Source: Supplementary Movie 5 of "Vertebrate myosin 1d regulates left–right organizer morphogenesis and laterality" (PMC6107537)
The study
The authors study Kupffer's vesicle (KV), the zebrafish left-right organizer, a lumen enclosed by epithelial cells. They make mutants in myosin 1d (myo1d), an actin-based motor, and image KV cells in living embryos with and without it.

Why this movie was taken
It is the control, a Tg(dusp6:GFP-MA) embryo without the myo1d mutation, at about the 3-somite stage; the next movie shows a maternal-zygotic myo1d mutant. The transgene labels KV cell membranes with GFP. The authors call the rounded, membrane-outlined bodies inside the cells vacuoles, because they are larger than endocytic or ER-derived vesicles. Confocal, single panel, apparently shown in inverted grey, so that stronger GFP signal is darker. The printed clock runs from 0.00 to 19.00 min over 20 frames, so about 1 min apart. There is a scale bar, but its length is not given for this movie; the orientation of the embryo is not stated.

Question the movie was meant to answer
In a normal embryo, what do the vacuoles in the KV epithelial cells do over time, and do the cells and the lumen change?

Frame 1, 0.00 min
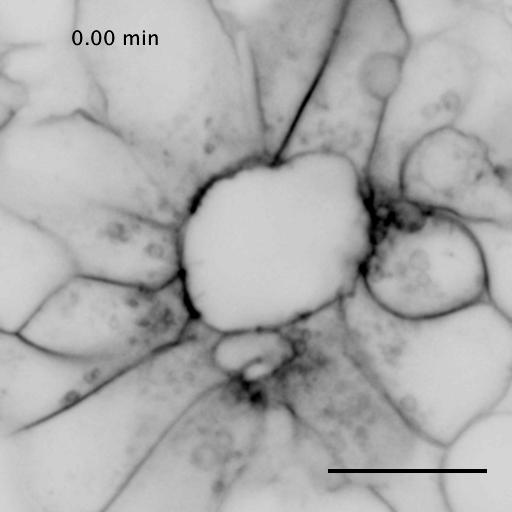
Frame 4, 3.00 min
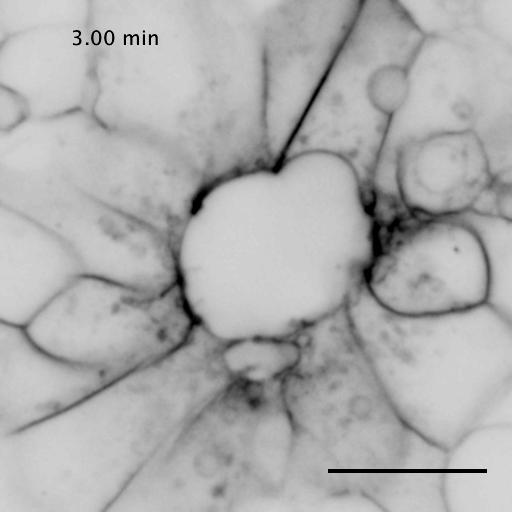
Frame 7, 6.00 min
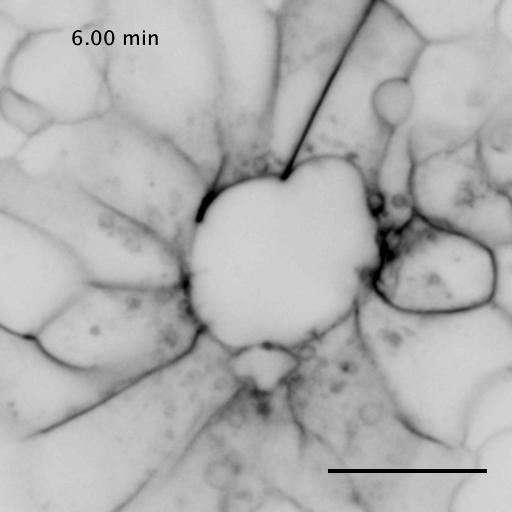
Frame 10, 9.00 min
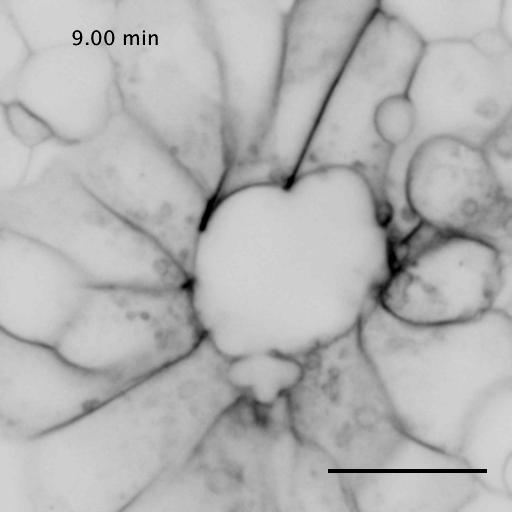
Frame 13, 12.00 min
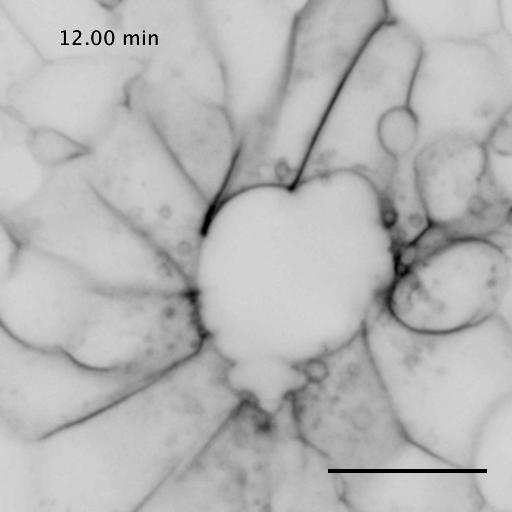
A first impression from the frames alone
The merging compartment may be a second small intercellular lumen that coalesces with Kupffer's vesicle, rather than a vacuole inside one cell. Seen: the compartment sits where several cells converge. Its base narrows to a point aimed at dense membrane and lateral boundaries. It keeps side lobes while closed. After opening it does not collapse, and its corners stay anchored while the fold beside the mouth smooths. Inference: an extracellular pocket held by junctions would have these corners and tapers, whereas a free cytoplasmic vacuole would tend to be round. Known: in zebrafish, KV forms as small lumenal spaces or rosettes that join into one lumen, so late coalescence is plausible. If so, part of what is scored as vacuole delivery would be lumen-lumen fusion, which matters for comparing with the myo1d mutant.

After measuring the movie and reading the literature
Side pocket, perhaps between cells, joins main cavity
In one normal zebrafish embryo, one pocket joins the left-right organizer's main cavity over about ten minutes, and where neighbouring cell borders end suggests, without proving it, that the pocket lies between cells and is not a fluid vacuole inside one cell.

The tests that would settle this finding cannot be run here: no z-stack of this pocket, no junction marker, no dye. My stand-in, counting membranes by wall darkness, failed its own control. Lateral boundaries, which contain two membranes, read no darker than a single apical wall, and the pocket's right wall is often darker than that apical wall. I have withdrawn it.

Kupffer's vesicle is a fluid cavity walled by epithelial cells. In this control movie one lens-shaped pocket (1 event, 1 embryo) sits against its lower wall and joins it. The joining is real within the imaged plane: the septum's weakest point rises from about 0.55 to 0.92 of lumen brightness between frames 1 and 11, while an apical wall elsewhere keeps its contrast. Bleaching or a global loss of focus alone does not explain that. The septum opens left of a dark node, and its right half remains as a flap.

What still favours a space between cells is position. Both lateral membranes visible below the pocket (2 of 2) end at its lower corners, and no boundary is seen continuing around it to the main cavity. The corners are blurred in frames 1-4, and a boundary could pass out of plane. Shape does not help: a closed body in the mutant movie turns from round to lobed and back. Interior brightness does not help either.

Whether it was a separate lumen is open. It may be a bay already connected above or below the plane: the gap clears gradually, the embryo moves, the pocket's area shrinks 27% and regrows, and a blurred fold grows across an open bay in the mutant movie. Septum width does not steadily increase, which weighs mildly against this. The wild-type 3D movie shows two dark spaces with a partition, which fits either reading. None of 5 other movies opened shows a second merging.

The paper cites this movie only for vacuoles and measured volumes only on spherical ones. Its Fig. 1c outlines two lumens in one mutant. Images of Supplementary Figs 1 and 4 and main Figs 2 and 4-6 were not seen. The nearest paper opened states that multiple KV rosettes can become one; the possible remainder is a merger of two open spaces at about 3 somites.

My judgement: 65% between cells (33% sealed second lumen, 32% open bay), 28% vacuole, 7% other. Mechanism, frequency and any link to myo1d are untested.

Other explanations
1. Bay of the main lumen revealed as a ledge leaves the focal plane, about 32%. For: gradual clearing over about 10 frames; en-face fuzz below fades at the same time; drift; pocket area changes; in Movie 6 f9-20 a blurred fold grows across an open bay. Against: reference wall keeps contrast, septum width stays 6-9 px to f11.
2. Large vacuole in one cell fusing with the lumen, about 28%. For: the paper's general reading; many smaller vesicles around; a closed body in Movie 6 goes from circularity 0.98 to 0.71 and back to 0.85, so lobes and corners do not exclude it; wall depths do not exclude it; interior brightness (0.85-0.93 of lumen) overlaps that closed body (0.875). Against: lateral membranes end on the pocket.
3. Debris, bleb or rounded cell at the apex, about 7%. Against: interior brighter than the flanking cytoplasm in f1-14 and finally continuous with the lumen.
4. Bleaching, global defocus or display change as the sole cause: unlikely, since the reference wall is stable.

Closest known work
Nearest that I opened: PMC10212091. KV cells may assemble multiple rosettes that become one; after Rab35 clustering a second rosette may fail to open. Same: several apical sites in one KV normally become one. What is left as new: a possible merger of two already open spaces at about 3S, seen once and not proven to be sealed lumens.
PMC12316458 (opened): apical focal points of DFCs rearrange into one before lumen formation.
PMC7062744 (opened): cytokinetic bridges mark the lumen site; no second lumen in the passages read.
PMC8460252 (opened): the passage found does not describe lumen merging.
PMC10247533 (abstract in search only): mouse axial mesoderm rosettes form lumens, expand and coalesce.
PMC6107537 (source, opened): vacuole fusion with the lumen, and a two-lumen mutant panel not discussed.

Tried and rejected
- Wall darkness as a membrane count: failed its positive control (lateral double membranes 10-38 counts against 22-47 for a single apical wall). Used as evidence in my first draft; withdrawn.
- Fixed-row septum scan: mixed in neighbouring walls; replaced by a bottleneck barrier and local profiles.
- Interior brightness as a lumen-versus-vacuole test: not discriminating.
- Shape alone: rejected, since a closed Movie 6 body also becomes lobed.
- Movie 1 as a repeat: 10 frames over 3-8S, side pockets not resolvable.
- Absolute size: scale bar length not given.

